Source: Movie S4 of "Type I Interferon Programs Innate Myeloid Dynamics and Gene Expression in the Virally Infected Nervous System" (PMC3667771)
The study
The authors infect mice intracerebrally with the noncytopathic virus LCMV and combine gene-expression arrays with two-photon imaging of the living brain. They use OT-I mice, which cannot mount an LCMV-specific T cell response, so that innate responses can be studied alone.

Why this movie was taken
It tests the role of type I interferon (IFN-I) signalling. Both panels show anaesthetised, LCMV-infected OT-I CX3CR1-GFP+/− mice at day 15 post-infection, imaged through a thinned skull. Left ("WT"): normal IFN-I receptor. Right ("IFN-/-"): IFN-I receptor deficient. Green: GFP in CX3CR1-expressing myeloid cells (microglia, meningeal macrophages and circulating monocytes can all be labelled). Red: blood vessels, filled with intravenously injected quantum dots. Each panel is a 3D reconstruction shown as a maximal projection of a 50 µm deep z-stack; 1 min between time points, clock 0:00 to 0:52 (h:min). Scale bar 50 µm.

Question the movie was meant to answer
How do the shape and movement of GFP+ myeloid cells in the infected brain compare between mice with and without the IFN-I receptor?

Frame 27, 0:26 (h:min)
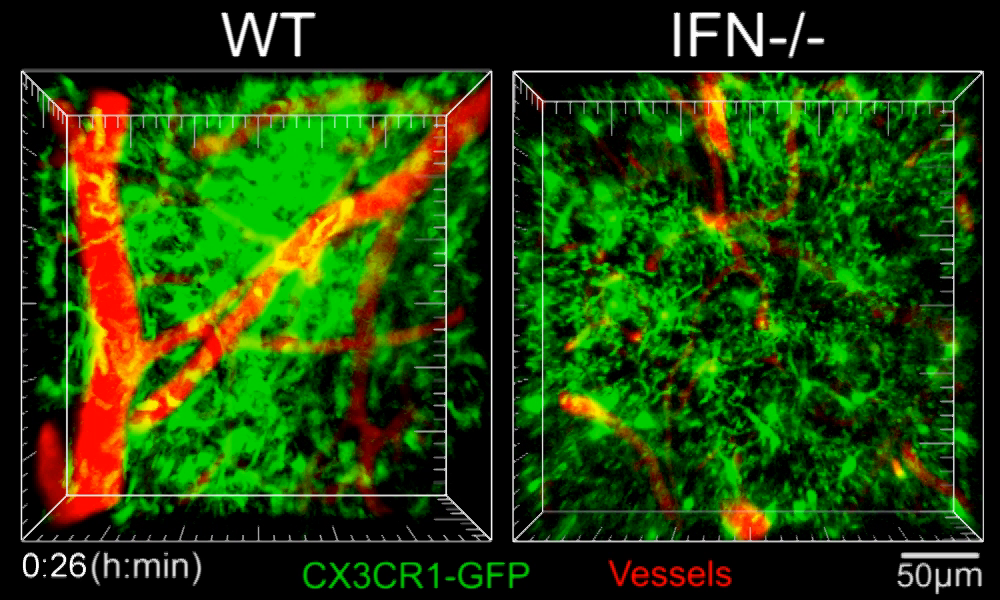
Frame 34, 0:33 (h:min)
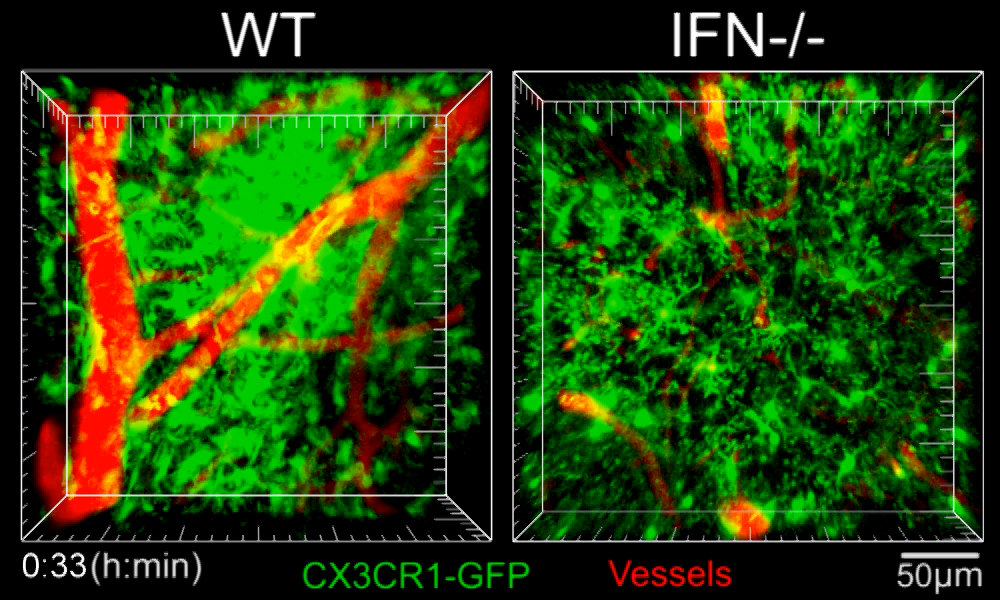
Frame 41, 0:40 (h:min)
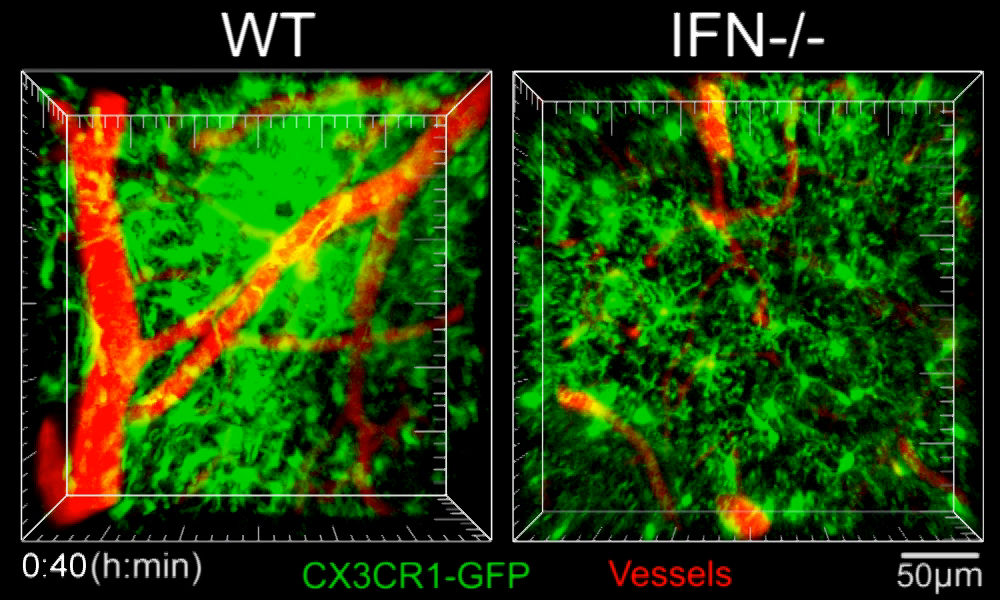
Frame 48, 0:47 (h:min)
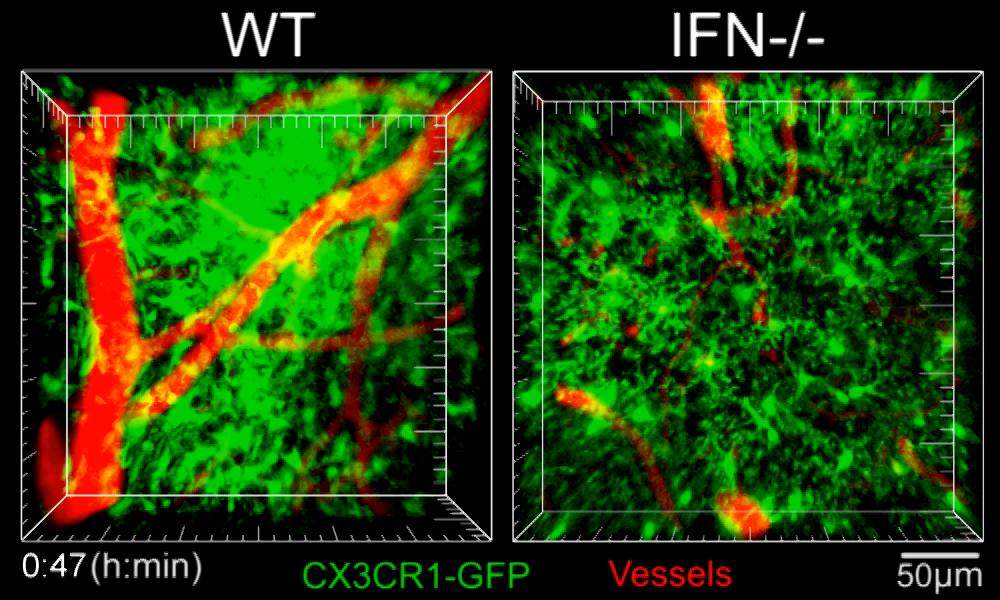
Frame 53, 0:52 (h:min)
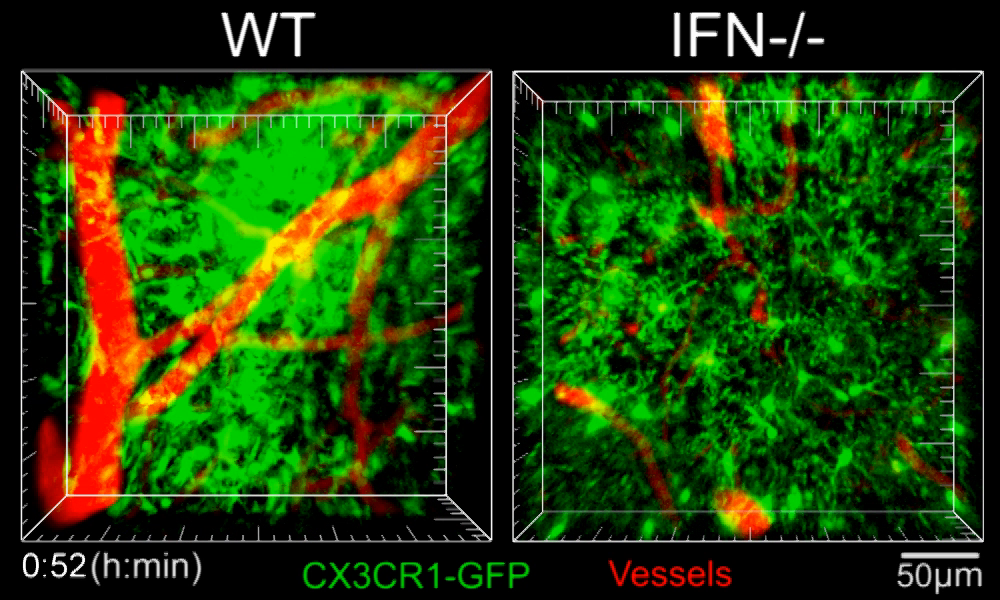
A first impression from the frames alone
A cell-sized hole opens in the otherwise continuous myeloid sheet, narrows and partly reopens. Seen: a compact, angular GFP-free gap about 10 µm across appears by about 0:37, is sharp at 0:40–0:43, is much smaller by 0:47 and shows again at the end. The surrounding sheet stays filled and the fork vessel stays recognisable. An earlier gap near here deepened and filled before 0:19. Inference: settled myeloid cells may withdraw and re-extend a lamella. Alternatively, an unlabelled cell (a neutrophil, a GFP-negative monocyte or a non-specific T cell) may push through or sit in the sheet, or a large phagocytic pocket may form. A gap confined to one place is harder to explain by drift of the whole field, but a small tilt or depth change over a fixed unlabelled object could still cause it.

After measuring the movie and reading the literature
A lasting gap among immune cells changes shape
In one movie of an infected mouse brain, a dark spot about one cell wide among crowded fluorescent immune cells is already there at the start, nearly fills once and comes back, but the movie cannot tell what lies in it or what fills it.

What cannot be tested comes first. The file is a maximum projection, so it does not show how deep the dark gap lies, whether it spans the myeloid layer, or what occupies it. Any cell-biological cause is therefore inference.

In the infected, receptor-intact brain, activated myeloid cells are crowded and displayed at saturation, so they look like a smooth sheet. The first reader saw a cell-sized hole open in it late in the movie. The hole is real, but it is already there at the start, about 10 µm across. Overlap links it through 53 of 53 frames at three thresholds. That method is not fully specific: 14 of 36 displaced masks also lasted, while 22 were lost within one frame. The registered frame sheet is the second support.

The gap does change. In the reader's window its darkest area goes from 197 px at frame 44 to 57 at frame 48 and 158 at frame 53, yet this filling ranks only 2 of 7 similar patches. The clearer event is earlier: between frames 18-19 and 20-21, 72% of the gap fills, against 4.9% of the panel's dark pixels, rank 1 of 11. By frame 22 it is back, 1-2 px from its old centre.

Evidence points both ways on the cause. The gap does not co-vary with 13 other tracked gaps (median correlation 0.02), which favours a local cause such as processes moving across it. But the panel's largest fall in dark fraction is at frame 20, and smaller ones fall at frames 46 and 48. Gap darkness also follows panel darkness at 0.38. Tilt or a depth shift may therefore contribute to both narrowings. I give 0.65 to a fixed gap with moving processes, 0.22 to tilt or depth.

Rapid filling of gaps is not special: 5 of 31 starts here, 2 of 23 in Movie S1 and 1 of 6 in Movie S3. I withdraw the earlier claim that other gaps persist, because 89% of random seeds did too.

The paper's Figs 4 and 7 show similar spaces without comment, and its introduction cites constant process scanning. The nearest opened paper shows reversible wrapping of neurons by reactive CX3CR1-GFP cells in prion-infected slices (PMC12782555). One gap in one animal, without a label for its content, adds little to that.

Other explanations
Tilt or depth shift over a fixed unlabelled object (about 0.22): both narrowings coincide with small panel-wide falls in darkness, and a local tilt cannot be excluded. Against: the gap change is far larger than the panel's, and 13 other gaps do not co-vary.
A motile unlabelled leukocyte entering (about 0.05): the gap is present from frame 1; no leukocyte label exists, so an unlabelled cell that sits there throughout is not excluded.
A phagocytic pocket (about 0.03): no formation or inward movement seen; untested.
Other (about 0.05).
The reader's withdrawing and re-extending lamella is one form of the best reading, not a separate share: untested, because no lamella is resolved in the saturated projection.
Perfused vessel: not supported, no displayed red in the core in 53 of 53 frames.
Splice or repeated frame: lowest frame-to-frame correlation 0.89, no isolated drop at frame 20 (0.91).

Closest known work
Nearest opened: PMC12782555 (passages): in slices of prion-infected Cx3cr1-EGFP brain, reactive myeloid cells contact or envelop neuronal somas for minutes to hours, reversibly. Same: reactive CX3CR1-GFP cells and, possibly, changing cover of a soma-sized space. Differs: ex vivo, prion, occupant identified, resolved contacts. Left as new: at most a possible in vivo viral example, which this projection cannot show.
PMC3667771, the source paper (passages), itself cites earlier work that microglial processes are highly dynamic and continually scan; rapid process movement is thus known.
PMC8525634 (passages): processes of surface microglia seal gaps between astrocytes after head injury, seen intravitally. Differs: injury and astrocyte gaps.
PMC7250868, PMC5854356, PMC7753044 (abstracts only): phagocytic cups on motoneurons, and neutrophil-microglia contact with labelled cells.

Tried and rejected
Withdrawn: my earlier statement that 10 of 13 other gaps persist. With the same adaptive tracker, 125 of 141 random seeds (89%) also 'persist', and 7 of 14 tracks fill more than half of the measuring disc, so that count and the CV comparison from a check carry no weight; the same tracker gave the 52 of 53 figure, now replaced by the overlap chain.
Withdrawn: that there was no whole-frame brightness change at frames 19-21; there is a small one, the largest fall in dark fraction of the movie.
Overlap-chain survival in S1, S3 and the wider WT panel does not beat, or only partly beats, its displaced control (29 of 31 against 90 of 124 in S4).
The fixed-box 'hole2' correlation of a check is replaced by 13 tracked gaps; since those tracks are loose, this is moderate evidence only.
Registration is uncertain: chained and direct estimates disagree, strongly in S3, so S3 counts are weak. The chained totals of S3 and S4 are equal with opposite sign; their individual steps differ, so this appears to be chance.
Late opening, perfused vessel and splice: tested and not supported.

